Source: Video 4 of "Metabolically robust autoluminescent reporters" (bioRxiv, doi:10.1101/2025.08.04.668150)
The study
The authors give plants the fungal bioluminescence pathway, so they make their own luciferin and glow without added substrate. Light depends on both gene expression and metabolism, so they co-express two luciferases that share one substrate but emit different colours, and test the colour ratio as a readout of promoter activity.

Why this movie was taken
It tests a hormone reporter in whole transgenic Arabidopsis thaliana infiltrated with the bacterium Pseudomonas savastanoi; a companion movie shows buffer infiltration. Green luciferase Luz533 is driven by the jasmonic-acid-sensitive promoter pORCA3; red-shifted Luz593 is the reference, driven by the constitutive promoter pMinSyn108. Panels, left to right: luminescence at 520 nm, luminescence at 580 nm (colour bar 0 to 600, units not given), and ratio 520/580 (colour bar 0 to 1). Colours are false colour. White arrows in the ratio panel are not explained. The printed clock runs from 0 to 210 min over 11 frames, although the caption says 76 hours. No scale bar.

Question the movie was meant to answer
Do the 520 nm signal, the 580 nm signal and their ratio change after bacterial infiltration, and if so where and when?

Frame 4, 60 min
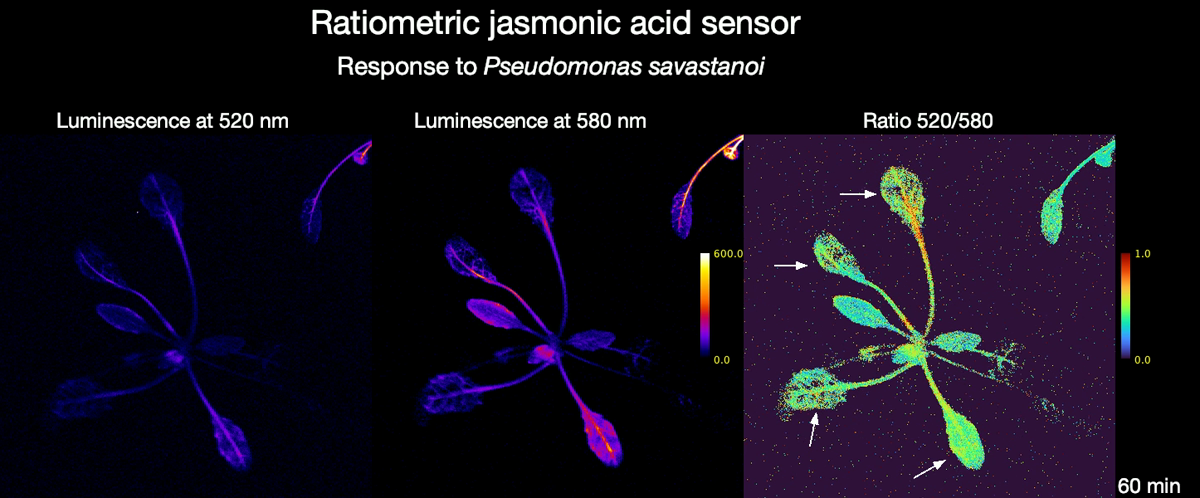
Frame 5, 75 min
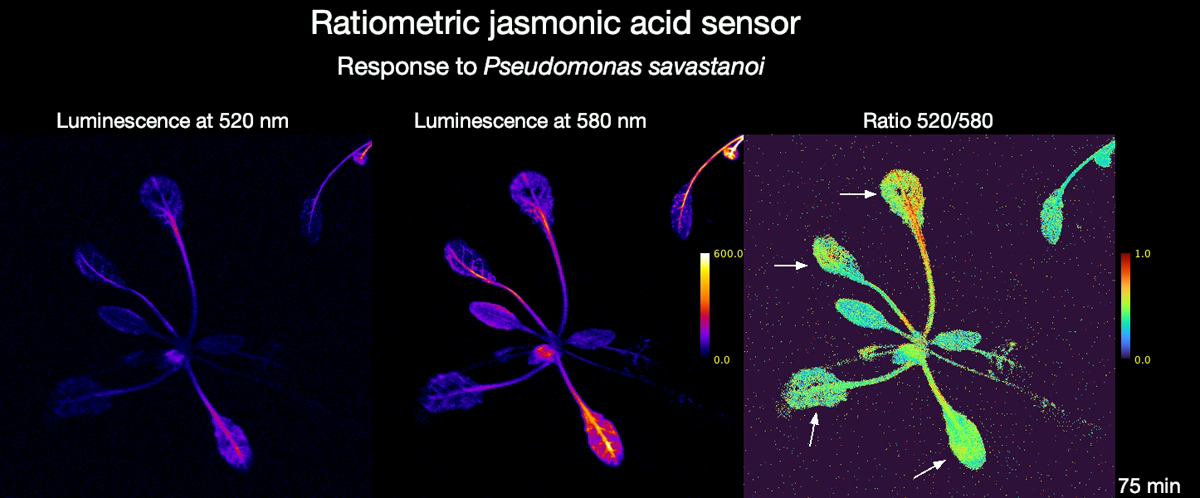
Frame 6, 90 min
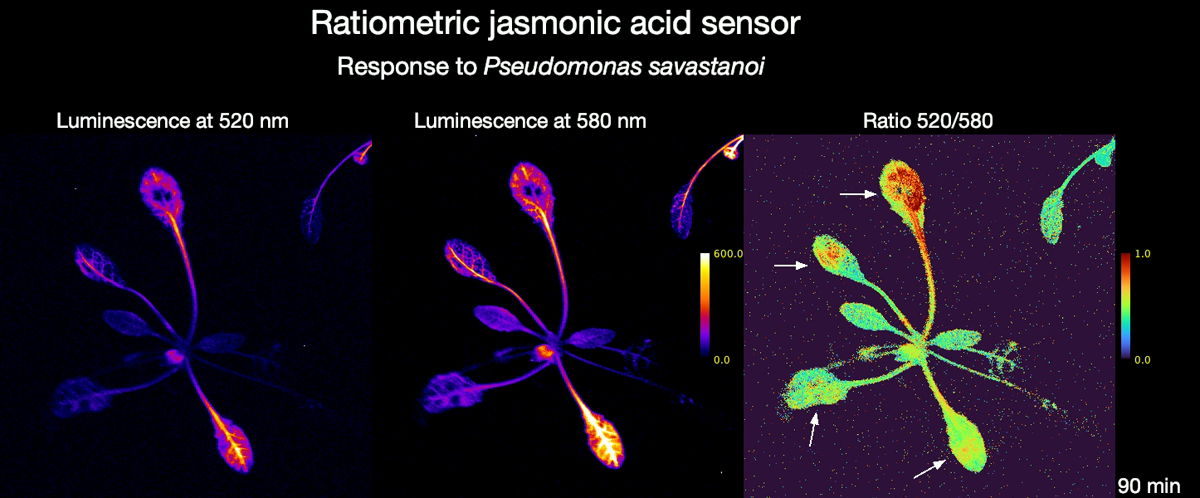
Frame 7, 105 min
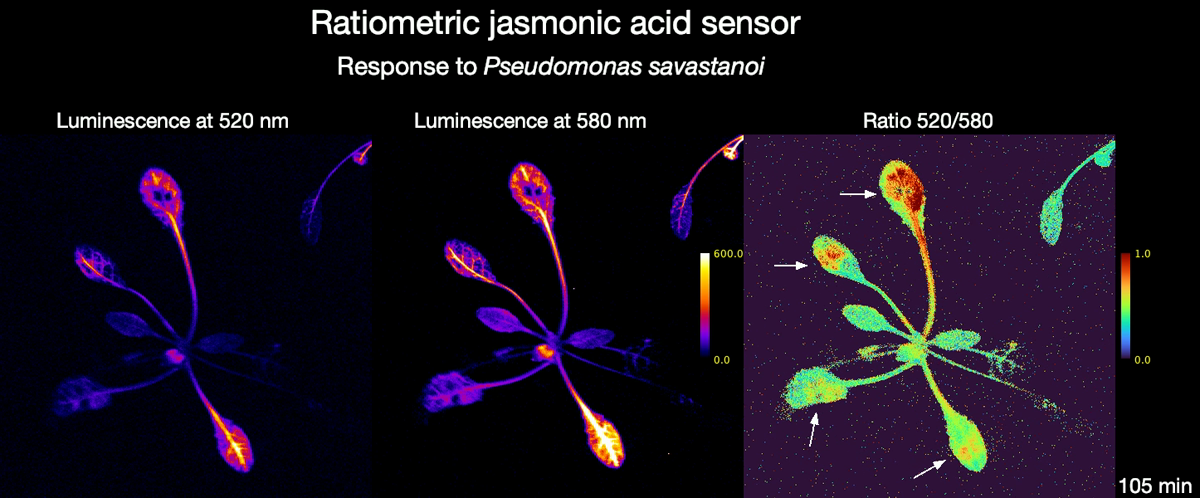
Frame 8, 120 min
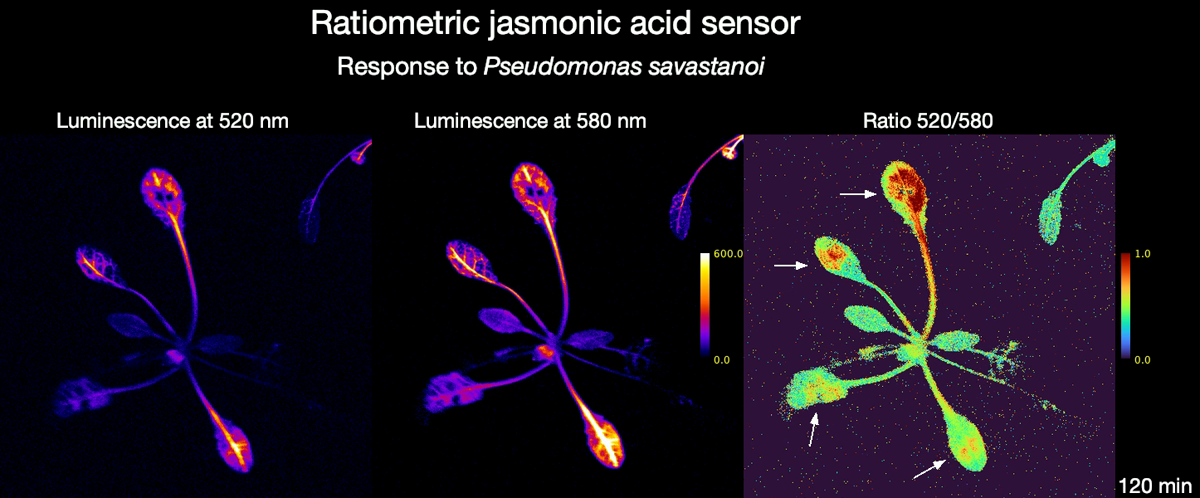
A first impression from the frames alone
Light surge and jasmonate-reporter bias separate between infiltrated leaves of one plant. Seen: the lowest leaf has the largest early surge in both luciferases (60-90 min, peak at 90-105 min), yet its blade ratio stays near 0.45-0.51. The uppermost leaf surges too, but its ratio climbs to about 0.74 overall and 0.9-1.0 on one side. Established: both luciferases use one substrate, and the notes cite fast brightening at infiltration sites in constitutive lines. Inference: infiltration starts two separable programmes, a metabolic one that raises luciferin supply and a jasmonate one acting on pORCA3, and leaves can show the first almost without the second. The notes report that buffer leaves also brighten, which supports a bacteria-independent metabolic arm. The lowest leaf also acts as an internal control, because the ratio barely moves through a several-fold change in total light.

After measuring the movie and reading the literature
Infected leaves all brighten; colour shift varies
In one bacteria-infiltrated plant all four treated leaves grew brighter, but for the first two hours the green-to-red ratio that reports jasmonate-promoter activity rose clearly in only two of them; by three and a half hours all four had patches of raised ratio, so the split is one of timing and strength, not all-or-none.

Four leaves of one plant were marked after infiltration with P. savastanoi. The claim is that the lowest brightens without the rise in green-to-red ratio that reports pORCA3, unlike the top leaf.

First, what speaks against it. By 210 min none of the four leaves lacks a ratio response: between 45% and 100% of each blade exceeds 0.6. The lowest leaf has a late distal patch near 0.7. The top leaf, not the lowest, has the larger fold surge (13-fold against at least 5.6-fold). The lowest leaf's ratio is not stable throughout: it jumped 39% in the first 20 min. And its 75-90 min step is shared by two uninfiltrated leaves and a neighbouring plant, so that step is not its own.

What survives is a difference in timing and strength. From 60 to 120 min, relative to uninfiltrated leaves, the ratio is flat in 2 of 4 infiltrated leaves (lowest and left) while they brighten, and rises in 2 of 4 (second modestly, top from 1.41 to 1.86). The lowest leaf is simply the brightest example.

The buffer movie shows 4 of 4 leaves brightening with small ratio gains. Early on, the lowest bacterial leaf resembles them: 3-11% of its blade is above 0.6 at 90-120 min, against 0-3%. From 150 min it exceeds them (25% against 0-4%; at 210 min 63% against 0-22%). One buffer leaf also forms a patch near 0.7, so infiltration alone can raise the ratio. The buffer plant had no usable uninfiltrated leaf, so this comparison is not normalised.

Mechanism is untested. No metabolite, transcript, hormone or dose per leaf was measured. That luciferin supply drives the surge is inferred from constitutive lines in a related paper (PMC13376918), where the pORCA3 response to this bacterium was ascribed mainly to wounding. In another infection study jasmonate accumulated only by 18 h (PMC4791170), so the early rise need not be caused by the bacterium. Unequal inoculation is the plainest reason for the leaf differences.

The paper already makes the general point in its text, and Supp. Fig. 14B prints this plant with the top leaf red and the lowest mostly yellow-green, and plots intensity falling while ratio rises. Its averages hide the leaf differences, which it does not discuss. What is left is a small, unreplicated difference in onset.

For reuse of the movie, two cautions matter more: the shared 75-90 min step, and a 0-min ratio (about 0.37) that does not match the figure (about 0.43).

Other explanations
1. Unequal dose or inoculated area among leaves (about 0.6; compatible with the main account). For: patchy ratio zones in 4 of 4 leaves. Against: nothing measured.
2. Pre-existing leaf difference as sole cause (0.1). For: top leaf high before its surge. Against: it still rises from 1.41 to 2.05 times the uninfiltrated leaves, 60-150 min.
3. Ratio set by substrate level through different luciferase kinetics (0.15 as main cause). For: top leaf has both the largest surge and ratio; brightness gradient in the lowest leaf at 90-120 min. Against: flat quartiles at 60-75 min; lowest leaf brightens more than the second but its ratio rises less; ratio stays up as light falls.
4. Acquisition or display artefact as sole cause (0.03). For: shared 75-90 min step, saturation, thresholding, sequential exposures, 0-min mismatch. Against: leaves differ within the same frame.
5. Water-soaked tissue changing 520/580 transmission: may explain the 0-20 min jump, which occurs in 3 of 3 measurable infiltrated leaves and in neither uninfiltrated leaf; untested.

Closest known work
Source preprint (opened): same plant and same general point, ratio separated from intensity; it reports leaf averages.
PMC13376918 (opened in part), nearest independent-of-this-movie paper: single-colour pORCA3 lines responded to P. savastanoi within 2.5 h, 'primarily to wounding itself', and constitutive lines brightened at infiltration sites. Same promoter and same proposed metabolic arm; differs in being N. benthamiana for those tests and lacking a reference colour in the same leaf.
PMC4791170 (opened in part): in DC3000-infiltrated Arabidopsis leaves JA accumulated only by 18 h and coronatine first between 6 and 10 h. Different strain, but it makes a bacterial JA cause at 90 min doubtful; wounding is as likely.
PMC10927554 (opened for keywords): only transformation methods returned.
PMC10363767, PMC7164954, PMC7306620: listed by search, not opened.
Left as new: only the leaf-to-leaf difference in timing and strength, in one plant.

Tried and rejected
My earlier statement that the lowest leaf's ratio rise is no bigger than in buffer leaves: dropped, since it exceeds them from 150 min. Saturation as cause of its low ratio: rejected; unsaturated quartiles agree and the ratio panel has its own scale. Bacteria-specific light surge: not supported, since 4 of 4 buffer leaves brighten; fold size there is uncertain because two or three start near background. Lowest leaf as a clean internal control: rejected (0-20 min jump, shared step, late patch). A synchronous 75-90 min step in the buffer movie: x1.00-1.05 in three leaves, x1.19 in one on 41 pixels, so not established there. Small buffer leaf, left buffer leaf patches and low petiole: too few valid pixels.

